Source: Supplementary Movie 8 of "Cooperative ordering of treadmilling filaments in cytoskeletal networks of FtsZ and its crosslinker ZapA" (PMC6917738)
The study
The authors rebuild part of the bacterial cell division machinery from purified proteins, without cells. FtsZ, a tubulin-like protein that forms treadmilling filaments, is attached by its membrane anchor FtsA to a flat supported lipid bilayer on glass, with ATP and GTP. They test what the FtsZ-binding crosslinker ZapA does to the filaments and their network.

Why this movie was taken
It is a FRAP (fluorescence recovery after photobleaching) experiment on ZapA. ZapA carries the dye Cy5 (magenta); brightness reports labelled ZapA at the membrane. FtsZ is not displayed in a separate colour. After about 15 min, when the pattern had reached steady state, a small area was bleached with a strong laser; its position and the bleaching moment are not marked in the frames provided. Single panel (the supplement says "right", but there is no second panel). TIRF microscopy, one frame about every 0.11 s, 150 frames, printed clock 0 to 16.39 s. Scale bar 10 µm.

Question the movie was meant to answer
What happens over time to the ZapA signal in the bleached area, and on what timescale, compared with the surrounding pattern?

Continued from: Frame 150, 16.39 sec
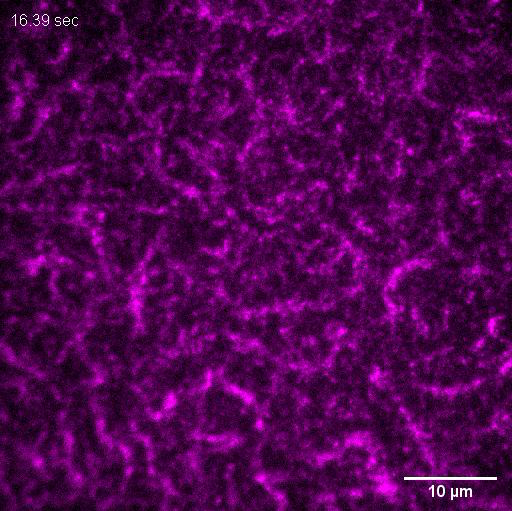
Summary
FtsZ polymerises with GTP into filaments held on the bilayer by FtsA, and ZapA docks on them and bridges neighbours. ZapA decorates a branched network at steady state (0-2.1 s), with strong frame-to-frame flicker on fixed tracks. At 2.20 s, bleaching has removed most Cy5 signal from a soft-edged patch about 25 µm wide. ZapA signal returns throughout the interior, core and edge in step: about a third of the loss is back by 2.64 s, half by about 3.1-3.3 s, three quarters by 4.07 s and 85-90% by 4.7-5.2 s. It reaches a plateau at about 7 s, at 95-100% of the earlier level, and stays there to 16.39 s. Unbleached ZapA probably arrives from solution and replaces bleached molecules as they leave FtsZ.

Averaged over a second or so, the network has the same main tracks before and after the bleach. Most streams that seem to break or join in single frames persist in these averages; only slower changes, such as the weakening and return of one link below the patch, look like remodelling. ZapA therefore probably crosslinks through many brief contacts on longer-lived FtsZ bundles. FtsZ is not shown, so its persistence is inferred.

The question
ZapA signal in the bleached area returns quickly and almost completely. Relative to the surroundings, half of the loss is recovered in about 1 s after the first bleached frame (0.7-1.2 s, depending on how the display scaling is corrected), with a time constant of about 1.6 s for a simple one-step return. The 2.64 s frame shows the patch refilling. By 5.17 s it is hard to see, but still about a tenth low. From about 7 s it matches its surroundings within a few percent.

Two limits remain. Each frame is rescaled for display, so only levels relative to the surroundings can be trusted, and an immobile fraction of a few percent cannot be excluded. The pattern jumps at the bleach as if at least about a second were missing from the printed clock, so some early recovery may be hidden.

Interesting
First, ZapA turns over much faster than the filaments it crosslinks. In the study's FtsZ bleaching movie with ZapA, on the same printed clock, half recovery takes about 4-8 s, against about 1 s here (fairly sure of the order, less of the ratio). Bleaching both proteins in one field would give the ratio directly.

Second, stretches several micrometres long flicker within tenths of a second, while FtsZ bundles in that matching movie barely change from frame to frame. In the two-colour movie, recorded more slowly, ZapA flickers far more than FtsZ, and their frame-to-frame changes are unrelated. Swaying or lifting bundles are therefore unlikely; few labelled ZapA molecules binding and leaving, plus photon noise, probably suffice (moderately sure). Raising the labelled fraction of ZapA should reduce the flicker without changing the recovery time.

Third, dense bundles might hold ZapA longer than thin ones. High-speed AFM found residence times of 0.34 s on single filaments, 0.66 s on double filaments and 3.8 s next to other ZapA molecules (PMC12216130). One rate is enough to describe this recovery, and the bright node at the patch's lower right returns to about its earlier level, so this movie neither shows nor excludes such a difference (low confidence). Single-molecule dwell times sorted by local FtsZ brightness would decide.

